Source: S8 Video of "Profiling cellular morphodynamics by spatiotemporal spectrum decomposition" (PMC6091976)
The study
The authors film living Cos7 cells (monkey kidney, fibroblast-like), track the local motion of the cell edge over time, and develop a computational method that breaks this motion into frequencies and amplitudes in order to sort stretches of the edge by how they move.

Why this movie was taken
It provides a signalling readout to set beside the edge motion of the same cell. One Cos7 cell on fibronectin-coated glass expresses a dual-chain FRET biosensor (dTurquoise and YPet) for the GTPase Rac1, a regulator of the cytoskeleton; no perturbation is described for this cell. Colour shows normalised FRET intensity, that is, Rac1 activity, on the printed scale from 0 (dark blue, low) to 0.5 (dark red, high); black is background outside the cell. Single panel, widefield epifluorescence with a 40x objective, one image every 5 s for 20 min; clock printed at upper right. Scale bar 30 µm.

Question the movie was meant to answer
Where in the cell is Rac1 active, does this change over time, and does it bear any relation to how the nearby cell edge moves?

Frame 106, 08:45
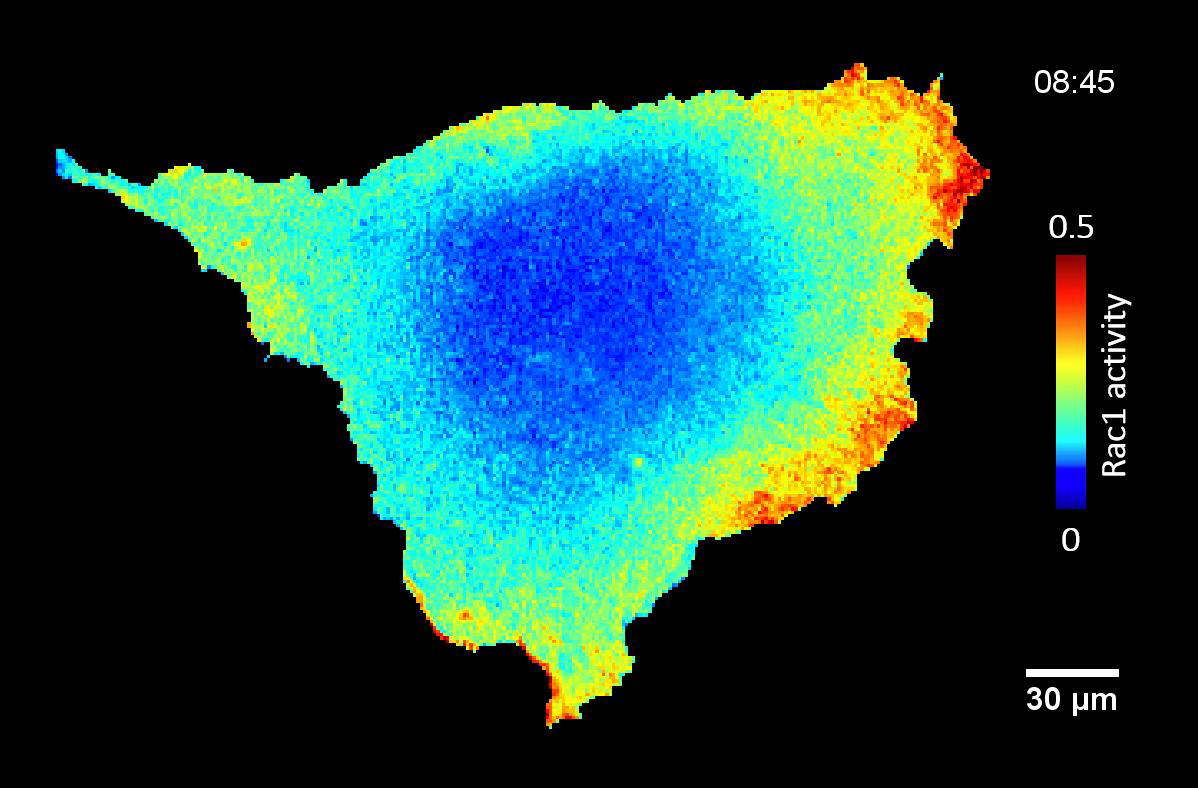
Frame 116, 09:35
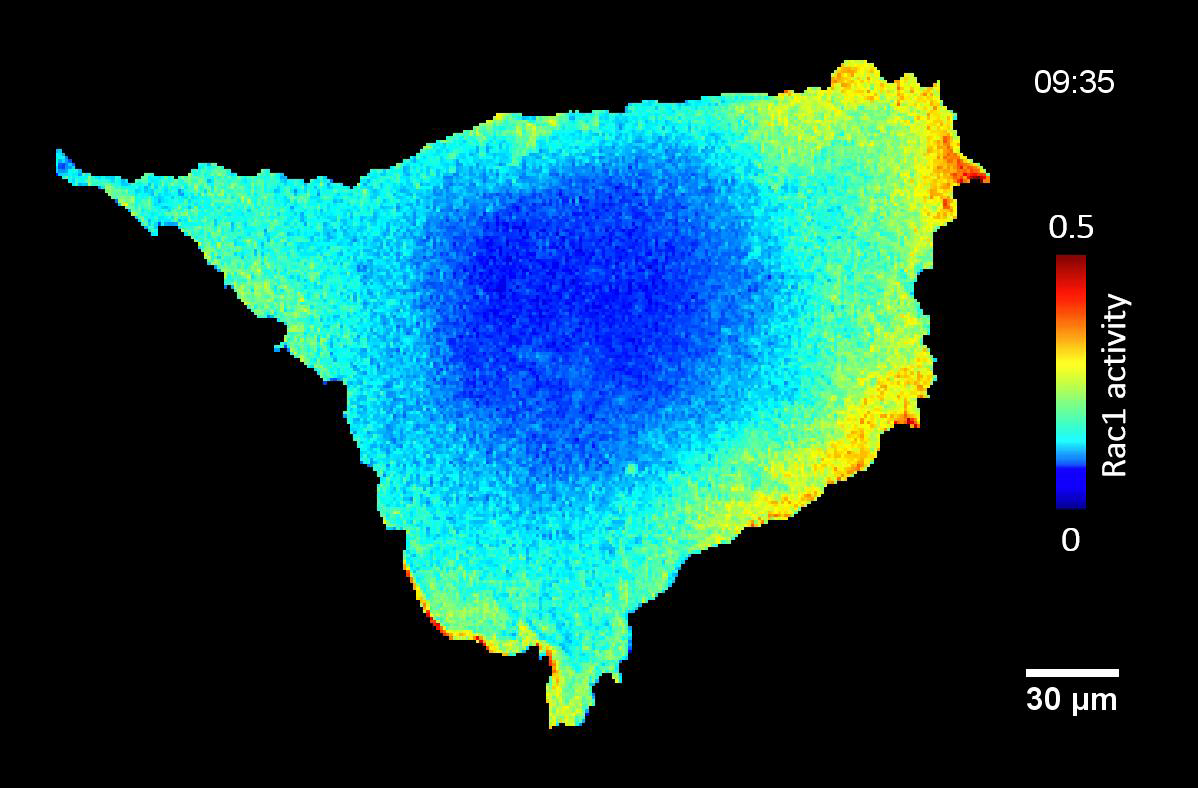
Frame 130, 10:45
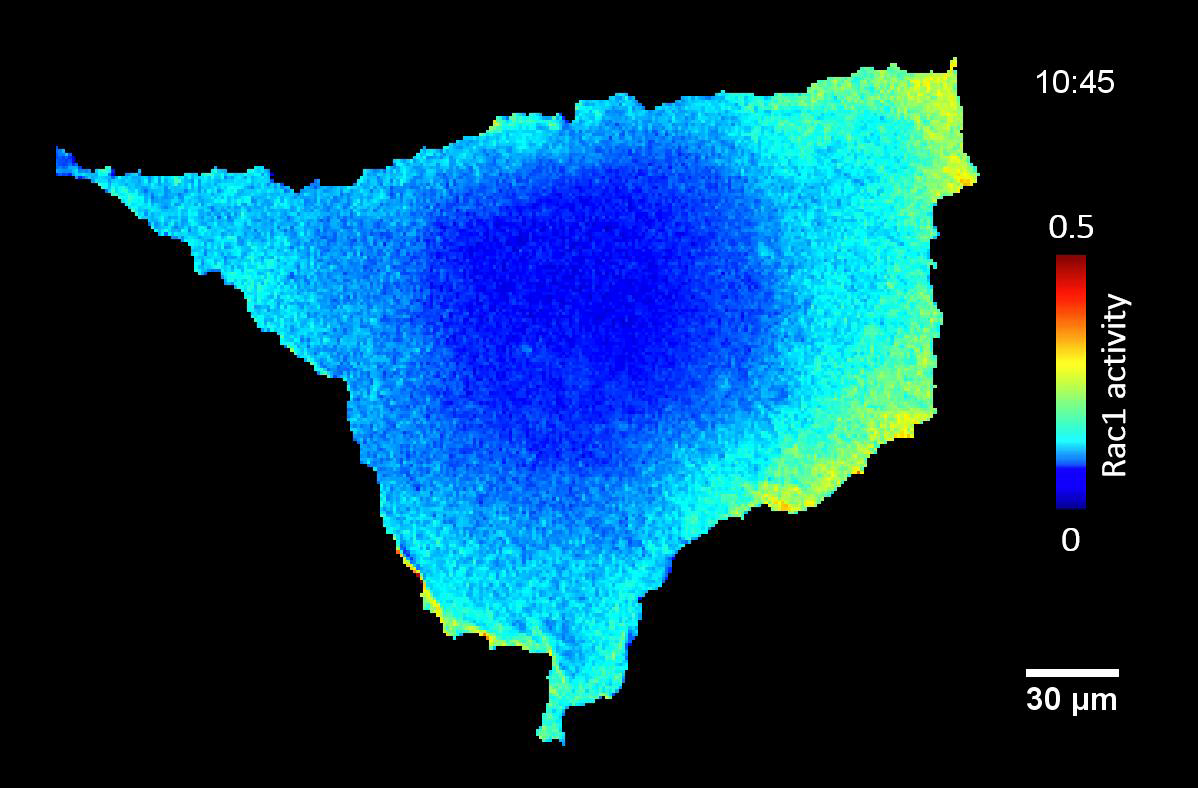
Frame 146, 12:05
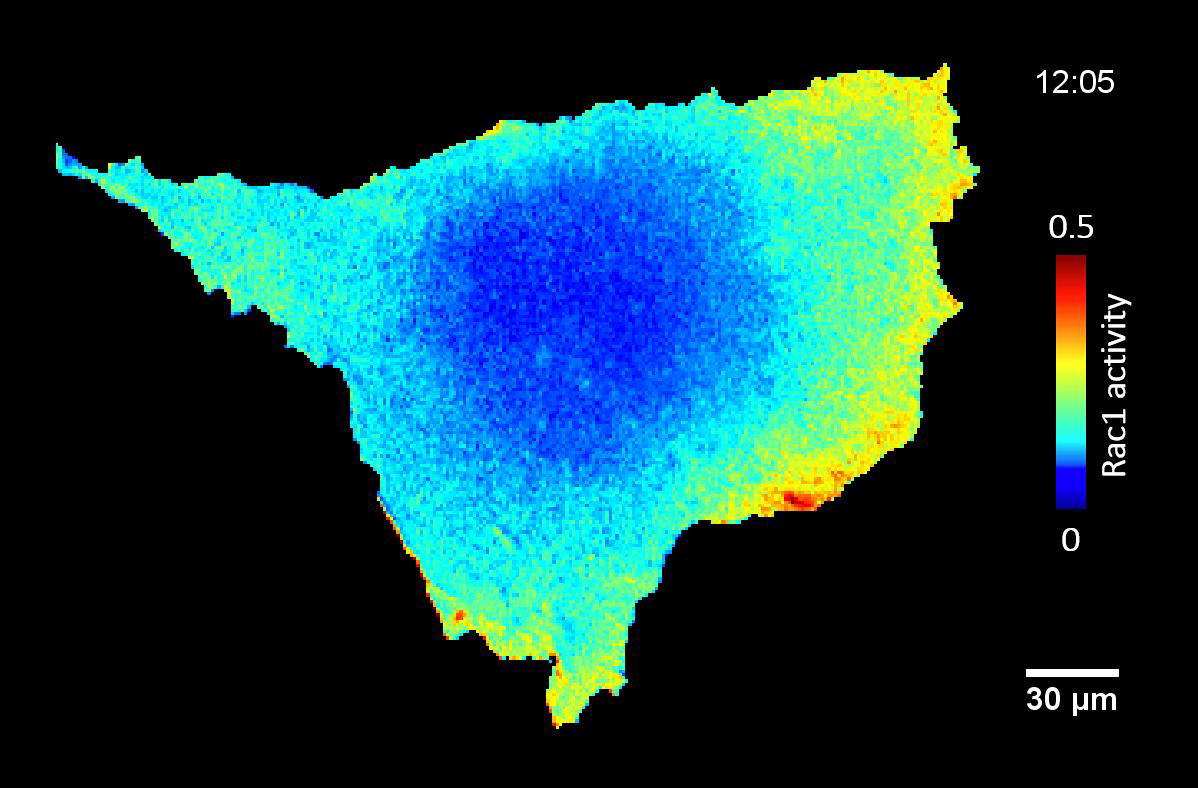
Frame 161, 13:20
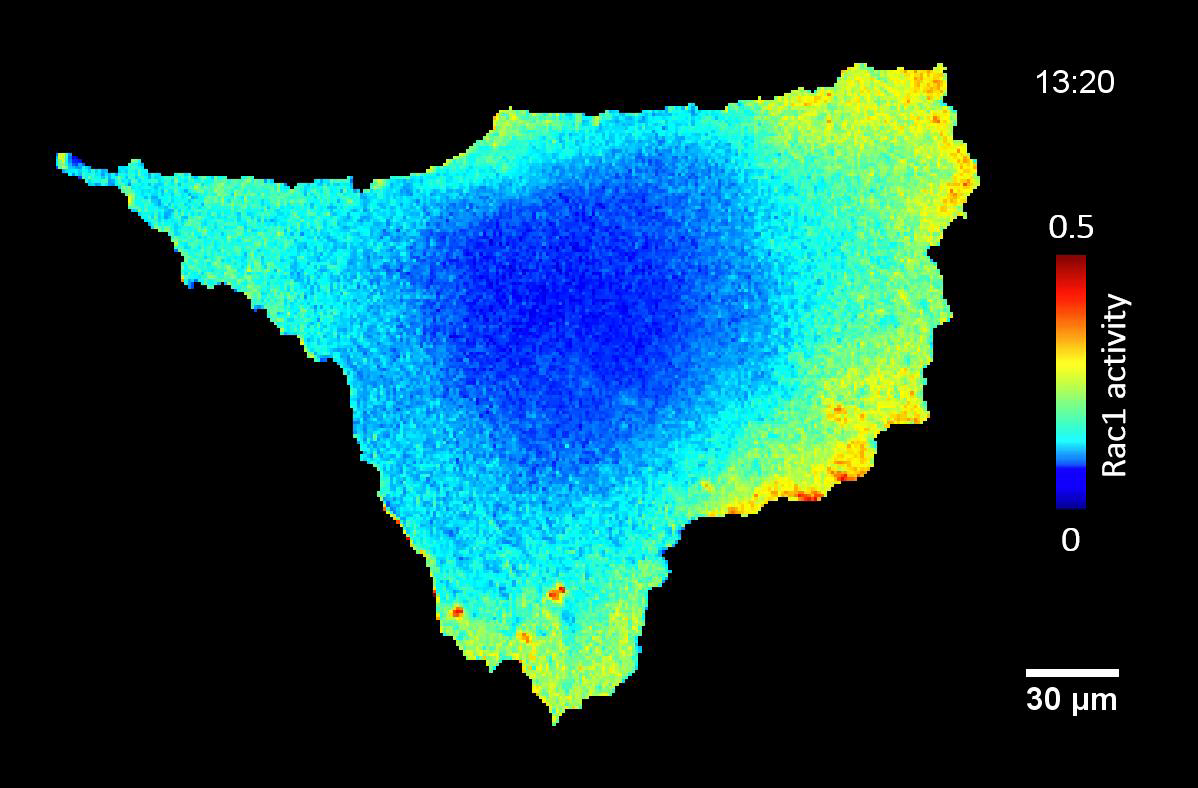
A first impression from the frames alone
Thin rims have opposite sign on opposite flanks, suggesting partial channel misregistration. Seen: the bottom-process flank facing the low-activity side often carries a high thin rim, while the opposite flank carries low edge pixels or a lower strip outside its active band (08:30, 10:45, 17:00, 18:15). At 18:50 the shoulder lobe also has a high rim on its edge facing the tapering process. Established: a small offset between FRET and donor images, or motion between sequential exposures, produces paired high and low ratio edges. Against a single uniform offset, the long low-activity margin often lacks a rim and the far-corner spur is strongly active through its width. The notes considered thin-edge error but not this directional pairing.

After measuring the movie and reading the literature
Bright and dark cell rims suggest camera misalignment
In this movie of one cell, left-facing edges on average have a bright Rac1 rim and right-facing edges a dark one in all 236 frames tested, most probably because the two colour images that were divided did not line up by a fraction of a pixel.

The paired rims are in the movie, but they probably do not show Rac1 biology. The decisive check, re-registering the raw channels, cannot be made from published files, so the cause is inferred. This is one cell.

At the places named, the left-facing flank of the bottom process carries a bright line one or two source pixels wide and the opposite flank a dark one. In frame means the left flank is high and the right flank low in 236 of 236 frames; the shoulder lobe's left-facing edge is high in 220 of 221. Over the whole cell, left-facing edges average high and right-facing low in 236 of 236 frames, although about a fifth of individual edge pixels disagree. The rims are visible by frame 10, earlier than first noted.

The pattern follows the image rather than a part of the cell. The outermost pixel changes smoothly from -0.09 on right-facing to about +0.10 on left-facing edges. Direction explains 27% of the variance and velocity 0.04%; advancing and retracting edges keep the same sign. In 39 of 40 small places with enough spread of direction, turning the edge changes the rim in the predicted horizontal sense. The long left margin, which seemed exempt, has a weaker rim that is still high in 236 of 236 frames. The fitted shift changes slowly and grows by half.

Some measurements go the other way. The vertical component is predicted in only 22 of 40 places. Left-facing edges of the far corner are high in only 112 of 145 frames, or 64 of 145 with another depth choice. The dark rim is about one pixel wide; beyond that only the bright one is clear. Interior structures are more often high-left than high-right (1,916 against 1,264 pairs), but the excess fades with depth and is absent in the deeper left and centre. Regional offsets remain. A single translation is therefore the main term, not the whole account; background error may supply the rest.

A toy model needs a shift of 0.2-0.5 source pixel. The Methods list separate CFP and FRET filters and one camera, and keyword searches found no registration step. Motion between exposures fails as the main cause because the sign does not reverse. Asymmetric blur remains possible, and is also an artefact.

Bias over the outer ten pixels is about 3-4% of the display index, so Fig 7, which averages windows, probably survives; it was not recomputed. Related edge-ratio and channel-shift artefacts are published. Thin hot margins in this movie should not be read as Rac1 activation.

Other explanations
1. Cell motion between sequential exposures: about 2% as main cause. It predicts reversal between advance and retraction; none is seen. It may add the small velocity effect.
2. Real Rac1 polarity along one image axis in the outermost pixels: about 3%. Against: it follows the local edge direction in 39/40 places and right-facing edges of the active side are low. For: regional exceptions and the weak deep-interior test leave it open without raw channels.
3. Channel-specific asymmetric blur (coma or tilt): about 6%. Not separable here from a translation; also an artefact.
4. Background or thin-edge division error: about 3% as main cause. It does not by itself predict opposite signs by local direction, but it is a likely source of the regional offsets and of the asymmetry between a wider bright and a narrower dark rim.
5. Chromatic magnification: about 1% as main cause; radial errors do not give one common direction, though a position-dependent shift may add to the offsets.
6. Display or compression: rejected; it has no reason to depend on edge direction.

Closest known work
PMC8418531 (opened by keyword) is the nearest paper opened: false ratio values at biosensor cell edges from background and division by small numbers, with donor and FRET images aligned by beads beforehand. Same: an edge artefact of ratio imaging. Differs: it is not the directional bright/dark pair from misalignment.
PMC5954143 (opened by keyword): translation, rotation and magnification between colour channels. Same: the proposed kind of cause. Differs: the passages returned do not treat FRET ratio rims.
PMC4766498 (opened by keyword) and PMC7646842 (opened by keyword): Rho GTPase edge dynamics and ratio software; no relevant registration passage returned.
PMC2998069 and PMC2885353 were not readable.
What is left as new: nothing biological; only the measurement that this published movie carries the effect. That misregistration gives paired bright and dark rims is established general knowledge; I found no open paper stating it in those words.

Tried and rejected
- My first draft said every left-facing edge is bright and that the left margin's offset cancels its rim. Counting shows 80.9% of left-facing pixels, and a reduced but still positive left-margin rim in 236/236 frames. Both claims were corrected.
- Inverting the printed colour bar: the recovered map was too dark; replaced by standard jet. Values are display index, not calibrated activity.
- Third-moment interior dipole test: inconsistent between time blocks; replaced by strong-pair counts.
- Tail rim in S9: the crop cut off the lower edge, so it tests nothing.
- A ratio-normalised fit failed (NaN) for the whole movie and last third; the first two thirds gave -0.129 and -0.155. It is not used.
- No micrometre value is given: in S9 the windows stated as 3 um are about 22 px deep while the 30 um bar is about 92 px by eye.

